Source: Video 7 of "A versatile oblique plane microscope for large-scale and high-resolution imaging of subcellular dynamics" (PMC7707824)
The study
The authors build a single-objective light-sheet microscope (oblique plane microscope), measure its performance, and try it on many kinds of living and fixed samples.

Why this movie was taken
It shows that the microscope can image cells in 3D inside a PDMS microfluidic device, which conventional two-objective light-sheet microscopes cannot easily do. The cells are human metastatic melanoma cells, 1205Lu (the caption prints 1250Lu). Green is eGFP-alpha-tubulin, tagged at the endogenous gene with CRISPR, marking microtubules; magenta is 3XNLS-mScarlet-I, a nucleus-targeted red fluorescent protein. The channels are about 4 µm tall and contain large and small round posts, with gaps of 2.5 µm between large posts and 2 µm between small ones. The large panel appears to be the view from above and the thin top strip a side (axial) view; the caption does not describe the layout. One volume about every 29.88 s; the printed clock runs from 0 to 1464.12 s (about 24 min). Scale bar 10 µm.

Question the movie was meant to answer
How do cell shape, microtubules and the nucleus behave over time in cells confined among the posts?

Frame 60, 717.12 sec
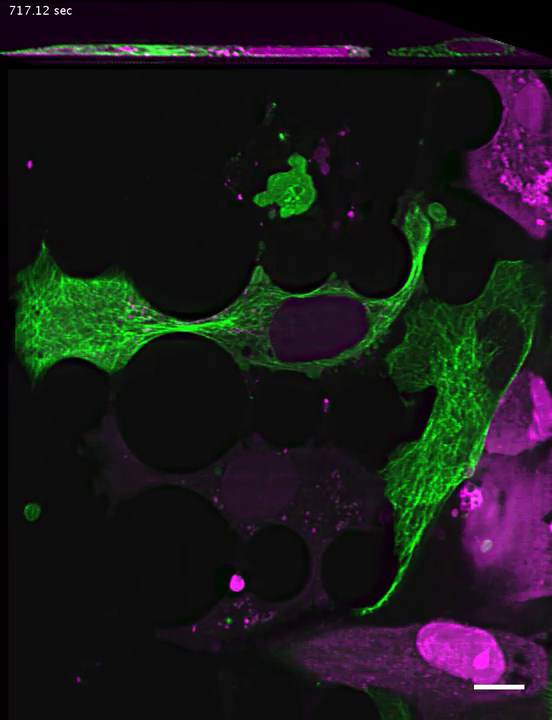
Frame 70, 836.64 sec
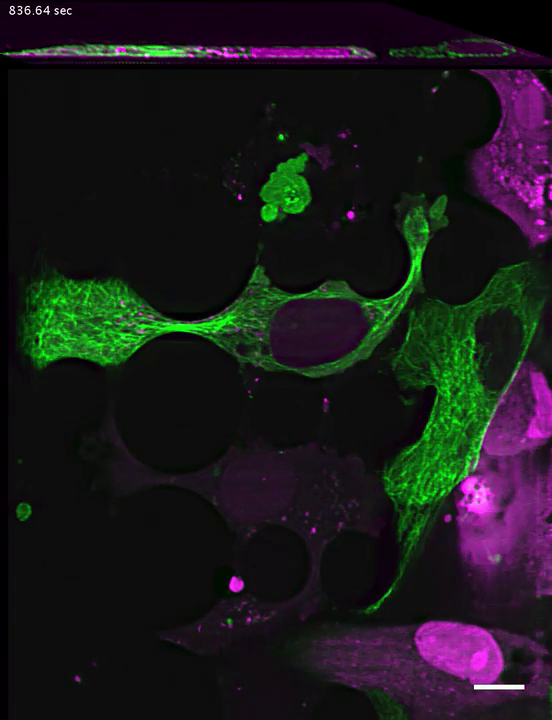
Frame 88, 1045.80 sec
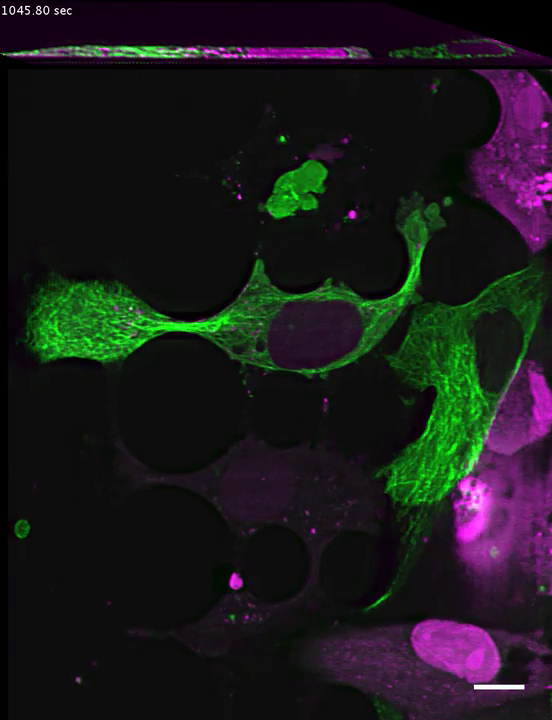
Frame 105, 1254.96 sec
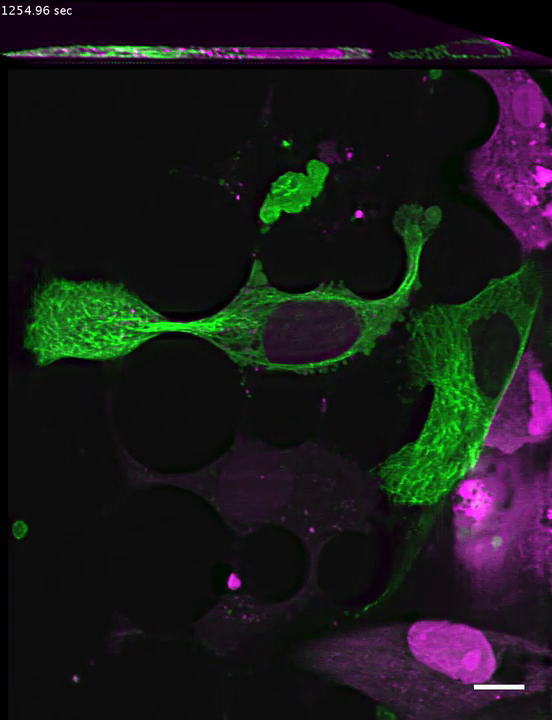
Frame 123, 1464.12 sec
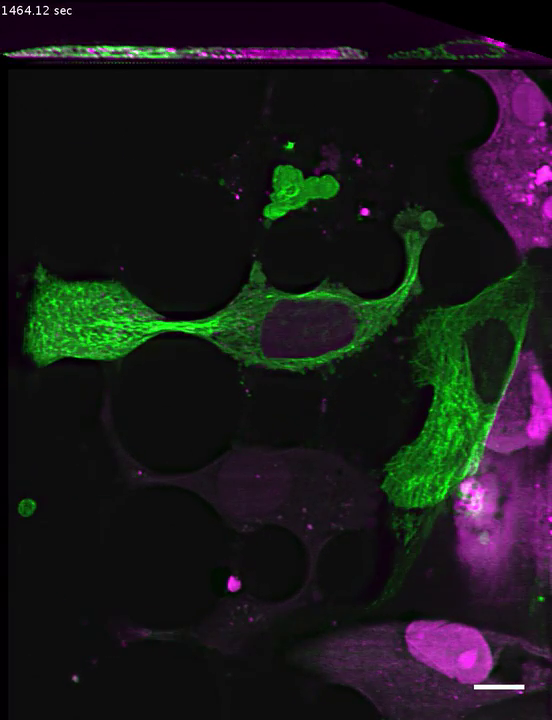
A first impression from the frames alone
An orphan microtubule bundle stays at the tail tip after the tail shaft has lost most of its microtubules. Seen: from about 717 to 900 s the shaft between cell body and tip fades to sparse wisps. The last several micrometres at the tip stay a distinct filamentous bundle at about 896-1195 s, then break into dots by about 1255-1315 s. The tip is dim at 866 s and bright again at 896 s, so the signal is not a simple monotonic decay. Established: microtubules anchored at the centrosome would be expected to be lost from the distal end first. Survival of the far end suggests severing, breakage or minus-end loss in the shaft, with a stabilised segment (modified or anchored at adhesions) left behind, or local regrowth between 866 and 896 s. Alternative: the tail tilts, so the tip re-enters the displayed plane or projection while the shaft leaves it.

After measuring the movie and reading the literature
The "stranded tail tip" is mid-tail, seen in slice
A stretch of microtubules seems left behind at the end of one cell's tail, but the main picture is a single thin optical slice and the paper's own figure, matched to about 359 s, shows that tail running roughly 25-30 µm further, so the "tip" was then only the place where the tail left the slice.

First, what cannot be tested: the total amount of tubulin in the tail. The movie shows the tail in one optical slice only, and its side view does not cut through the tail. Everything here concerns one tail of one cell.

Seen: from about 750 s the shaft loses its bright microtubules while the segment at the bend around the small post stays bright until about 1225 s and is gone by 1285 s. The segment outshines the shaft more than twofold at 16 of the 17 time points from 777 to 1255 s and at none of the other 33. The dip at 867 s is in the image too. Fading does not explain it.

The segment is not shown to be a tail tip. A row of the top view matches a single row of the side view better than its maximum projection at 50 of 50 times (0.86 against 0.55), and the red channel and the tail's own cell agree. Figure 5A shows the same field mirrored, at about 359 s by the blebbing cell and drifting debris. There the tail runs roughly 25-30 µm beyond the bend to a splayed end, while the movie's tail stops at the bend. For the disputed period itself I have only weaker evidence: a haze of 2-5 grey levels still continues past the 'tip'.

Does slice position explain the flicker? Partly. Tip brightness follows the depth of the cells in the slice (rho -0.80 on the central cell, -0.77 on the tail's own cell; circular-shift p 0.02 and 0.06). Against this, the 866 s depth step is large on the central cell (0.67 px) but small on the tail's own cell (0.14 px), depth barely reverses when the tip recovers at 896 s, and in one matched depth bin the late tip is brighter than the early one (119 against 57). Depth alone is not enough.

The shaft is different. At matched depth it is 3-5 times dimmer late than early, and the fall begins before the 866 s step. Either it lost microtubules or it moved out of the slice; the cause is untested. Microtubule loss in a retracting rear would be ordinary (PMC7265309), and the premise that the distal end must go first is weak because many microtubules are not centrosomal (PMC6698575).

The paper passages read do not discuss this. I judge the 'orphan tip bundle' mainly a slice artefact, probably together with ordinary shaft thinning. A fragment that truly outlived its connection remains possible, about 0.12.

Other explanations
(a) Real loss of shaft microtubules with rear retraction, the bend segment following later. FOR: at matched depth the shaft is 3-5 times dimmer late than early (central cell 51.7-52.0: base 203 to 49, mid 139 to 37; own cell, all three shared depth bins); it begins at 747-777 s, before the 866 s depth step; shaft brightness has no significant depth dependence against circular shifts (p 0.48-0.70). AGAINST: the tail's own depth is unmeasured, so its shaft may have moved out of the slice. About 0.6, and compatible with the slice explanation of the 'tip'. (b) Severing or minus-end loss leaving a stabilised orphan. FOR: the in-slice gap lasts about 6-8 min. AGAINST: no severing seen; far side continues out of the slice at about 359 s; linking microtubules may lie out of plane. About 0.1. (c) Regrowth at 866-896 s. FOR: fast recovery that the own-cell depth change does not explain. AGAINST: mid and base dip in the same volume, and base does not recover. About 0.15. (d) Bleaching, display scaling, repeated frames. AGAINST: stable controls, repeats removed. Under 0.03.

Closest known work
Nearest opened: PMC7265309 (keyword passages): dendritic cells show more microtubule shrinkage at the trailing edge, and local depolymerisation causes retraction. Same: microtubule loss with rear retraction in confinement. Differs: cell type; no orphan distal bundle in the passages read. It also says cells in microfluidic devices are too thick to follow all microtubules through z, the limit met here. PMC6698575 (opened at keyword passages): the centrosome accounts for under 10% of growing microtubules in 3T3 fibroblasts, which weakens the premise that the distal end must be lost first. Search summaries only: PMC8218694, PMC5898915. None of the search hits read described an orphan tail-tip bundle; not exhaustive. Left as new: nothing shown; only the untested possibility in the novel case.

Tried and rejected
Slice matching without a lateral offset failed; a 19 px offset solved it. The match was searched over offset, scale, row and depth; the winner (0.84) stood far above the median candidate (0.20), and the red channel and the tail's own cell agree. My first draft used depth from the central cell only and gave slice position 0.75 for the flicker; the own-cell measurement weakened this and I lowered it to 0.55. Circular shifts showed that the mid and base correlations with depth are no better than slow trends. Haze beyond the 'tip' was measured against a dark control but red from the other cell contaminates 298-866 s (green minus red negative there), so it is weak support. Residual drift of the lower right region was small after about 150 s. Red in the tail follows green and adds no membrane information. Figure pixels could not be loaded, so the match to Figure 5A is visual.

